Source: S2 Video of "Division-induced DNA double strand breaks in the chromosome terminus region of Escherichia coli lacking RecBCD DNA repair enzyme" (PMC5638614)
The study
The authors use sequencing and live-cell fluorescence microscopy to study the chromosome terminus region, opposite the replication origin, in Escherichia coli with and without RecBCD, the enzyme that starts recombinational repair of DNA double-strand breaks.

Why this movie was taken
It is one of two example time-lapses of the recB mutant. The cells make yGFP-ParB from a gene on the chromosome; it binds a parS site inserted at ydeV, about 10 kb from dif in the terminus region, so each copy of this locus should appear as a green focus. Green is the yGFP-ParB signal; the magenta is probably the bright-field image, though the paper does not say so. Single cropped view that starts from one bacterium, on an M9 glucose agarose pad at 30°C. One image every 10 min, 53 frames (about 520 min); the number at upper left is the frame number, not a time. Scale bar 2 µm. White double arrows and yellow stars are marks added by the authors.

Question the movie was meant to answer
How do the number and position of foci in each cell behave as the cell and its descendants grow and divide?

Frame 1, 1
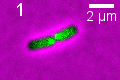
This *E. coli* cell is finishing division with two copies of its terminus locus, one on each side of the septum. yGFP-ParB binds parS at ydeV, about 10 kb from dif, and accumulates there as a focus, while unbound protein gives the weaker signal through the cytoplasm. A focus therefore reports that the locus is present, although two unseparated sister copies can look like one.

In normal cells, the two replication forks that leave the origin meet in the terminus, so this region is copied last. MatP links it to the division machinery at midcell, and FtsK pumps DNA at the closing septum so that XerCD can resolve chromosome dimers at dif. The sister termini thus separate late, close to the division site. RecBCD processes double-strand ends and loads RecA for repair; without RecB, a broken end cannot be repaired this way. The movie asks whether every descendant inherits and keeps the locus.

Here the envelope is deeply constricted, and each half, about 2 µm long, carries one bright focus beside the future new pole. That fits replicated, segregated termini and an apparently normal division so far, but bright-field constriction alone cannot show whether the cytoplasms have already sealed apart.

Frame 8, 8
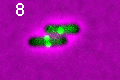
Both daughters have inherited the terminus locus and moved it from the new pole to midcell, and one has now duplicated it. The cells have come apart, slid alongside each other and lengthened about 1.4-fold in 70 min, to roughly 3 µm, so losing RecB has not stopped growth here. The locus left the new pole earlier in the upper daughter; in the lower one it stayed polar for about 30 min before reaching midcell. This recentring is normal in *E. coli*: as the origins and chromosome arms are replicated and moved apart, the terminus is drawn to midcell, where MatP links it to the assembling division machinery.

The lower cell now has two foci at midcell, separated across its width. Its forks have therefore probably copied ydeV, and the sister loci have come apart without yet moving toward opposite halves. The upper cell shows one focus, either unreplicated or holding unresolved sisters. So far neither lineage has lost the locus.

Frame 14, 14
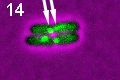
Both cells have segregated their duplicated terminus loci and are now dividing between them. The upper cell briefly resolved two foci 10 min after the last note, so it had copied ydeV too. For the next 30 min the sisters in both cells stayed at midcell, merging into one focus or splitting slightly; MatP tethering and remaining links between sister DNAs probably held them close. Within one 10-min step both pairs then parted along the cell axis as constriction became visible, fitting late resolution and FtsK-driven sorting at the septum. The cells lengthened about 1.4-fold in this hour.

The sisters in the upper cell now differ. One keeps a compact focus by the septum, while the other's signal is drawn out through part of its half of the cell, though still bright. Total yGFP-ParB in that half has not fallen and the unbound signal at its far end is unchanged, so the locus may simply be moving or out of focus; ParB leaving it is not excluded, but no copy is clearly lost. Both copies persist in the lower cell.

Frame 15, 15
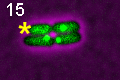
The daughter on the starred side of the upper division has apparently lost its terminus locus within one 10-min step. Its compact focus beside the septum is gone and its diffuse yGFP-ParB has risen by about half, against roughly a quarter in the other cells, as expected if ParB was released when the DNA around parS was degraded. Moving the locus into the sister would not explain that brightening, and the two copies had already parted across the constriction. The sister's drawn-out signal has gathered into one strong focus, moved inward from the new pole, so that locus is intact. Diffuse signal now differs clearly between the two sides, although unbound ParB should mix within seconds in a shared cytoplasm, which suggests that the cells are already sealed apart.

The loss coincides with the end of division. Probably, terminus DNA still caught at the closing septum broke, and without RecB the end was left to other nucleases. The break itself is not visible, and a focus missing in one frame still needs confirming. The lower pair keeps both foci beside its own constriction, so loss is not inevitable.

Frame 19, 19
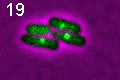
The starred daughter's loss of its terminus locus is confirmed and it has almost stopped growing, while its three relatives carry on the cell cycle. It shows no focus at any point in these 40 min, so a brief defocus is ruled out. Its yGFP-ParB stays diffuse and about twice as bright as its neighbours', as expected without parS to bind and with little growth to dilute it. It barely lengthens, while the others gain roughly a quarter. One probable reason lies beside ydeV: the *hipA hipB* toxin-antitoxin genes are next to dif, and degrading them stops cells that lack this region from proliferating (PMC5862497). Degradation may also have reached essential genes; the focus reports only the DNA around ydeV, so the extent is unknown.

The lower division ended without loss, and both daughters recentred their locus at different times: one within about 20 min, while the other held it at the new pole until a jump toward midcell in the last 10-min step. The starred cell's intact sister also keeps one focus near midcell. Losing the locus thus affected one of two sisters, in one of two divisions.

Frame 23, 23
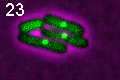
The three cells that kept their terminus locus have now duplicated it and are holding the sister copies together at midcell. Each briefly resolves two foci, 20 min after the last note, lying more across the cell's width than along its length. Ten minutes later each pair has merged into one focus, and it stays that way. The single focus now probably contains two sisters too close to separate, so it signals neither loss nor unreplicated DNA. Near-synchrony fits cousins of similar age, though a favourable focal plane could have helped resolve all three at once.

These cells lengthen by roughly a third or more in 40 min without clear division, repeating the late cohesion seen in the previous generation, consistent with MatP tethering and unresolved links. The starred cell's sister replicates its terminus too, so its inherited chromosome still works. The starred cell lengthens less than its relatives, and its unbound yGFP-ParB remains about twice as bright as theirs. Its signal rises over these frames, but signal across the colony rises too, so this is not evidence of fresh ParB synthesis.

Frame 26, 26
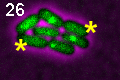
Two of these three divisions have each apparently left one daughter without the terminus locus, matching the earlier loss at division. In the lower cell, both copies are visible astride the septum, one of them weak; ten minutes later the newly starred daughter lacks a focus and its sister keeps one near the new pole. The upper pair never visibly separates along the cell: a focus stays at the septum, then moves into one daughter. Since that cell resolved two copies across its width earlier in this cycle, either one was degraded or one daughter received both.

The middle cell instead sorts its copies apart early in division. Both recentre, but one focus then becomes diffuse; without a star, this could be defocus, locus movement or a delayed loss.

The upper dividing cell is the first starred cell's intact sister, so loss may be recurring in that lineage. One possible cause is inherited DNA damage or linkage that keeps terminus DNA trapped at successive septa, where it breaks and, without RecB, is degraded. The first starred cell remains undivided without a focus.

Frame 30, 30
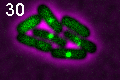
Both daughters that lost the terminus locus at the last divisions stay without a focus for 40 min, which confirms the losses, yet they keep growing, unlike the first starred cell. Each lengthens by about a fifth, against roughly a seventh to two fifths in cells with foci, and the lower one seems to be starting to constrict. Arrest therefore does not quickly follow every loss. Degradation may have spread less far here, or proteins made earlier, including antitoxin from *hipB* beside dif, may still sustain growth. Their diffuse yGFP-ParB was already about a third dimmer than the first starred cell's at the time of loss, and the whole colony fades in these frames, so the difference in brightness says little about growth.

The four other cells now hold their locus near midcell. The lowest recentred its locus within 20 min. The cell whose focus looked diffuse in the last note had a compact one 10 min later, so that was defocus or movement, not loss. Its sister twice resolves two spots, mostly across its width, with one focus between, probably cohesive sister copies again. The upper cell's focus is weak only in the last frame, too little evidence for loss.

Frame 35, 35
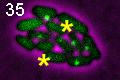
Terminus loss is now clearly running in families. Two of the four cells that still carried the locus each produce one daughter without a focus (starred), and both are the intact sisters of cells that lost it one division earlier. The other two, daughters of the pair sorted normally last time, sort their copies normally again, and all four of their daughters keep a focus. This strengthens the idea of an inherited defect, perhaps a circular chromosome with an unrepaired linear branch that is caught at each septum, broken and degraded.

In the lowest cell, one bright focus stays at the constriction, splits into two flanking the septum, and one is gone 10 min later: both copies existed, so mis-sorting is unlikely. The upper cell never shows two, so loss of a copy is only probable there.

The lower-left cell without a focus divides into two focus-free daughters, so losing ydeV does not immediately block division. The first starred cell remains undivided.

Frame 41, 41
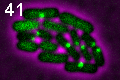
The normally sorting lineage is dividing without visible terminus loss: three of its four cells part their sister loci along the cell axis and keep both. They hold them together near midcell until late, with two briefly showing foci side by side across their width, then separate them within the last 20 min as constriction appears. The leftmost cell's copies still flank its septum, one weak, so its outcome is open.

The fourth cell keeps one bright focus where it is constricting. So do the two intact sisters from the loss-prone families, though the lowest is barely constricted. These probably contain unseparated sisters, but held-together and trapped DNA look alike here.

No missing focus returns. The two focus-free daughters at lower left barely lengthen in 60 min, while the top and bottom cells with foci gain about a third. Their growth slowed a generation after the loss, supporting the earlier idea that inherited proteins delay arrest. The newly focus-free cells still grow. Unbound yGFP-ParB brightens in all the focus-free cells, growing or not, so it does not mark arrest by itself.

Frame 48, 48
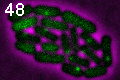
Both loss-prone families have lost the terminus locus from one daughter again, whereas the sibling lineage has divided without clear loss. The lowest cell held one bright focus at its constriction, then resolved two flanking the septum. Ten minutes later the starred daughter had none, so a copy was present and probably degraded. The top cell never shows two; its focus passes into one daughter, so mis-sorting remains possible. Loss has now followed three successive divisions in the lower family and probably four in the upper, supporting a defect inherited by each intact sister.

The fourth cell of the normal lineage, uncertain earlier, parted its copies into both daughters: its single septal focus was ordinary late cohesion. The leftmost pair's foci flicker but appear in each daughter. Weaker signal across the colony, including diffuse signal, makes missing foci in the last frame unreliable.

The focus-free cells starred a generation ago have now almost stopped lengthening, while the families that just divided gained at least a third, again fitting delayed arrest.

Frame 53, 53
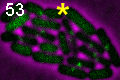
The upper loss-prone family has probably lost the terminus locus from one daughter yet again, in what would be its fifth successive division. Its cell held one bright focus at midcell for 40 min while a septum closed around it; within the next 10 min the focus appears beside the new pole of one daughter, leaving the starred sister without one. Two copies never resolve, so breakage and degradation fit the pattern, but mis-sorting remains possible, and no later frame can confirm the loss.

The intact sister keeps a chromosome that can grow and divide while probably passing the defect on. Meanwhile, several other cells brought their locus from near the new pole to midcell, and several in the normal lineage are constricting with foci at or beside the septum, one pair apparently flanking it. Those outcomes are unresolved, since weak signal hides copies.

Older focus-free cells, including the undivided first one, hardly lengthen, whereas the rightmost cell with a focus gains about a third. In the lower family the daughter that lost its focus at the last division also hardly lengthens, while its intact sister gains about a third and recentres its locus, so here arrest came quickly. Loss thus ends individual branches without stopping the colony.

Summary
In *E. coli*, the terminus is copied last, and MatP and late-resolving links hold the sister copies near midcell until division, when FtsK helps sort them. A yGFP-ParB focus reports the ydeV locus there. One dividing cell (0 min) gives two daughters, which move the locus from new pole to midcell, copy it, and part the sisters along the cell axis as they constrict (120 min). At 140 min one daughter loses its focus while its unbound ParB brightens, as expected if the locus was degraded; the focus never returns. More daughters lose theirs at about 250, 330 and 430-450 min, and probably one at 520 min. Losses stay in two families, each time in one of two sisters; the intact sister divides again and repeats the loss. A third lineage sorts its copies without clear loss. Focus-free cells slow or stop growing, some only after a generation. The break itself is not visible; probably terminus DNA caught at the septum breaks, and other nucleases degrade the end without RecB.

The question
Partly to clearly. Most cells show one focus, which moves from the new pole to midcell, briefly resolves as two there, and usually becomes one again until division. Normally each daughter then receives one (clocks 1, 8, 14 and 41). In the loss-prone families one daughter ends with none at or near septation (15, 26, 34, 44-46, 53), permanently wherever later frames exist. Degradation is best supported where two foci part across the septum before one disappears: the upper family's first loss (13-15) and all three lower-family losses (25-26, 33-34, 45-46). Later upper-family divisions show only one focus at the septum, so mis-sorting remains possible there. Weak signal makes late counts unreliable, and one colony without a wild-type control gives neither frequency nor proof that RecB loss is the cause. Published counts do: 0.6% of wild-type and 32% of *recB* cells lack this focus; about 18% of *recB* divisions start a loss, and about 75% of these are transmitted (PMC5862497).

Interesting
1. Loss recurs in the intact sister's descendants. The pattern is clear here, its structure inferred. Later work proposes a circular chromosome carrying a broken, linear branch that is cut at each septum: loss requires division, survives without MatP, and stops being inherited when the chromosome is linear (PMC5862497). Following origin and arm loci along with ydeV in pedigrees could show the branch crossing the septum.

2. Arrest follows loss at different delays: the first starred cell almost stops within 40 min and one late focus-free cell grows little from the start, while another divides into two focus-free daughters before slowing. I am confident of the difference, not the reason. The *hipA hipB* toxin-antitoxin genes lie beside dif, and their degradation stops such cells; without these genes most focus-free cells divide again (PMC5862497). Delay may therefore reflect how long inherited HipB lasts, or how far degradation spreads. Tracking HipB levels and several loci with growth would separate these.

3. Sister cells recentre the locus at different times, one within about 20 min and the other after 30 to 40 min at the new pole. In wild type this move is rapid, varies between cells, and coincides with the completion of origin segregation (PMC10657355), so different replication timing is a likely reason; pole age is another. It appears in two early sister pairs, so confidence is low to moderate. Tracking many pairs with origin and replisome markers and known pole age, in wild type and *recB*, would test it.

